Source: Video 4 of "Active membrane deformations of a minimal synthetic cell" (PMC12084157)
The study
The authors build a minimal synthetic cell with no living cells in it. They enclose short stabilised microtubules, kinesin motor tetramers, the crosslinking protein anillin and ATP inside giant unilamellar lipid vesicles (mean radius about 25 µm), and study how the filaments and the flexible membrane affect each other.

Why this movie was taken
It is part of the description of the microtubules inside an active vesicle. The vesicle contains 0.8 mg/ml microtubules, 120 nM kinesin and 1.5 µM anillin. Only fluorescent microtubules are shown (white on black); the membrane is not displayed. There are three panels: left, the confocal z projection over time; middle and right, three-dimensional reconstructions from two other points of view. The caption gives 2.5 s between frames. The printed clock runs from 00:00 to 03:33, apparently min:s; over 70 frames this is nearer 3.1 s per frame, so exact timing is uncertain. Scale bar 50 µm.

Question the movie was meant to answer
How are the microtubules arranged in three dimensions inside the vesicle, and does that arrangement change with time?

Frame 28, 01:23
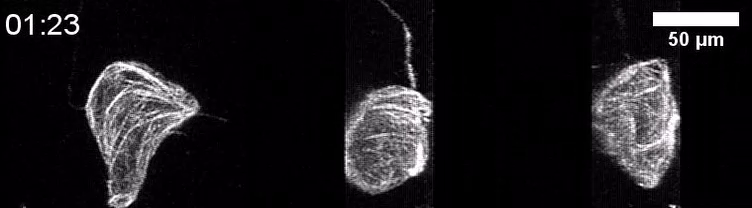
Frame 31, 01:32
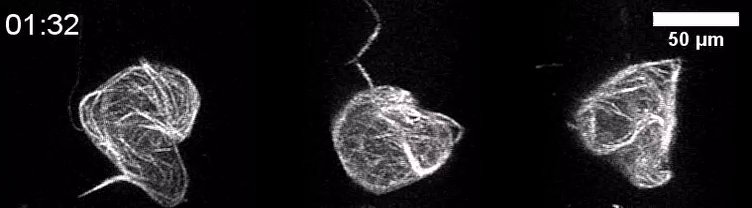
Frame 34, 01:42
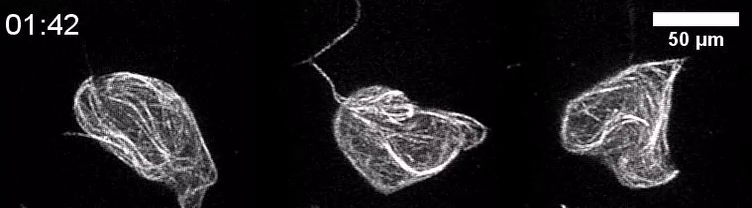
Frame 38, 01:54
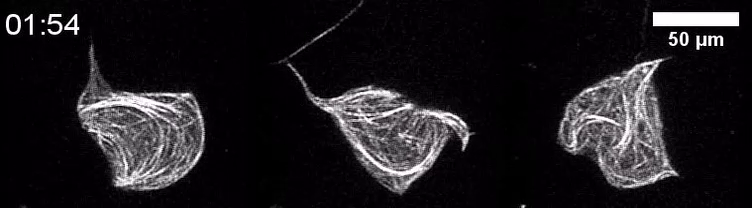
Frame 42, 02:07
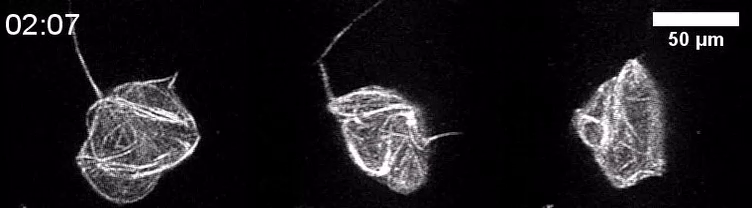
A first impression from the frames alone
Bundle-filled corners repeatedly form where a thin tube was already rooted. Frames: thin processes leave one flank at 01:17, and by 01:23 nested bundles converge on a corner there with a thin process ahead of it. At 01:48 a corner sharpens near the faint process's last visible root. At 02:47-02:53 a thick spike rises along the former side arm. Inference: an existing tube may act as a shape memory, giving bundles a low-cost opening and steering the next protrusion independently of alignment defects. The reverse is equally plausible: fluid tube roots may slide toward corners that bundles are already making.

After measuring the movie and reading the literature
No sign that old tubes steer new corners
In one synthetic cell pushed from inside by microtubule bundles, 3 of 36 new corners arose beside an existing membrane tube, no more than chance, and only one of the three proposed cases clearly shows a spike running up an older tube.

A synthetic cell filled with kinesin-driven microtubule bundles keeps throwing out corners and thin membrane tubes. The first reader saw three corners arise where a tube was already rooted, and asked whether tubes act as a shape memory. The direct test came out against that, in the one vesicle available.

Only the left panel carries time; the others are turntables of frame 48. Video 1 is the same recording with the membrane and 30 more frames, so it allows a larger count but not an independent repeat.

One of the three cases is clean. In the first, bundles already form a corner about 11 µm from the nearest root, and the sliding root meets it one frame later. This is the order the reader said would refute the idea. In the second, a faint tube touches the shoulder at frame 34 but cannot be made out when the corner sharpens. The third is real: a side arm left by a Y-junction stays faintly visible and a bundle-filled spike then runs along it.

Across Video 1, a root lay near 3 of 36 new corners one frame earlier, against 3.4 expected by chance. Other detectors, and windows of up to five frames, also show no significant excess. The upper limit is about 22% of corners, with faint tubes sometimes missed.

One frame after a corner, tubes are in excess, 12 against 3.5. I first read this as corners capturing tubes. A further test weakens that: counting only long tubes it is 5 of 33 against 2.2, P=0.054, and roots move toward new corners in only 5 of 9 pairs. The excess is largely the corner's own short tip. One late case looks like an older tube joining a new spike, but merging is inferred.

The simplest account is that bundles make corners regardless of old tubes, roots wander, and a surviving tube is now and then refilled. The cause is untested. The paper reports poking, which makes tubes that retract, and shows deformations that travel, merge and split. Its poking movie starts at frame 37 of this recording. I found no mention of tube re-use in the text read, the five main figures or the supplement captions read. In the nearest paper, a second bacterium enters a tube already made inside a vesicle, while entry into an empty tube was never seen. What is left as new is one refilling by a microtubule bundle, and one possible case.

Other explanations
(1) Tubes act as shape memory and steer later protrusions: 10%. For: event 3, possibly event 2, and slightly raised counts at 30 px (8 vs 6.2, not significant). Against: no significant excess anywhere, event 1 reversed. A weak effect is not excluded (CI to 22.5%). (2) Pure chance overlap and projection, with no relation at all between tubes and corners: 23%. For: observed equals chance before corners; marginal long-tube result after them. Against: event 3 is continuous over about six frames and co-linear. (3) Display artefact: under 2% for the left panel, because Video 1 shows the same shapes in both colours. (4) Alignment defects set the corners: not testable, the director field is not resolvable in a z projection.

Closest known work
PMC9407364 (passages read) is nearest: E. coli inside vesicles; 'a second cell can enter an already formed tube, causing its extension', but swimming into a pre-existing cell-free tube 'was never observed'. Same: active agents inside a vesicle re-using a tube. Differs: bacteria, not motor-driven bundles. Left as new: one case of a microtubule bundle filling a faint existing tube. PMC12084157 (source, passages read): poking makes tubes; moving, merging deformations; no re-use. PMC7680900 (passages read): fascin-actin bundles make protrusions in vesicles; no re-use in passages read. PMC5121334 (abstract only) and PMC4934920 (abstract only): defect dynamics of active shells; bundling makes tubes. Merging of fluid tethers is recalled knowledge, not opened; searches in checks did not return it.

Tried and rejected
First detector found too few corners. A looser root detector picked up haze; it too gave no excess before (9 vs 12.2) and an excess after (20 vs 11.5). Right-hand panels rejected for timing. The event-2 tube ahead of the tip at f35-36 was inconclusive. My own earlier reading that tubes are drawn into corners was weakened by the long-tube and root-motion tests: of 11 after-corner hits, 6 had a root within 45 px one frame before and 5 did not. Not run: independent vesicles, full 3D tracking, induced tubes; the available movies do not allow them. A root was detected the frame before in 28 of 33 onsets, so the null is not mainly missing data.

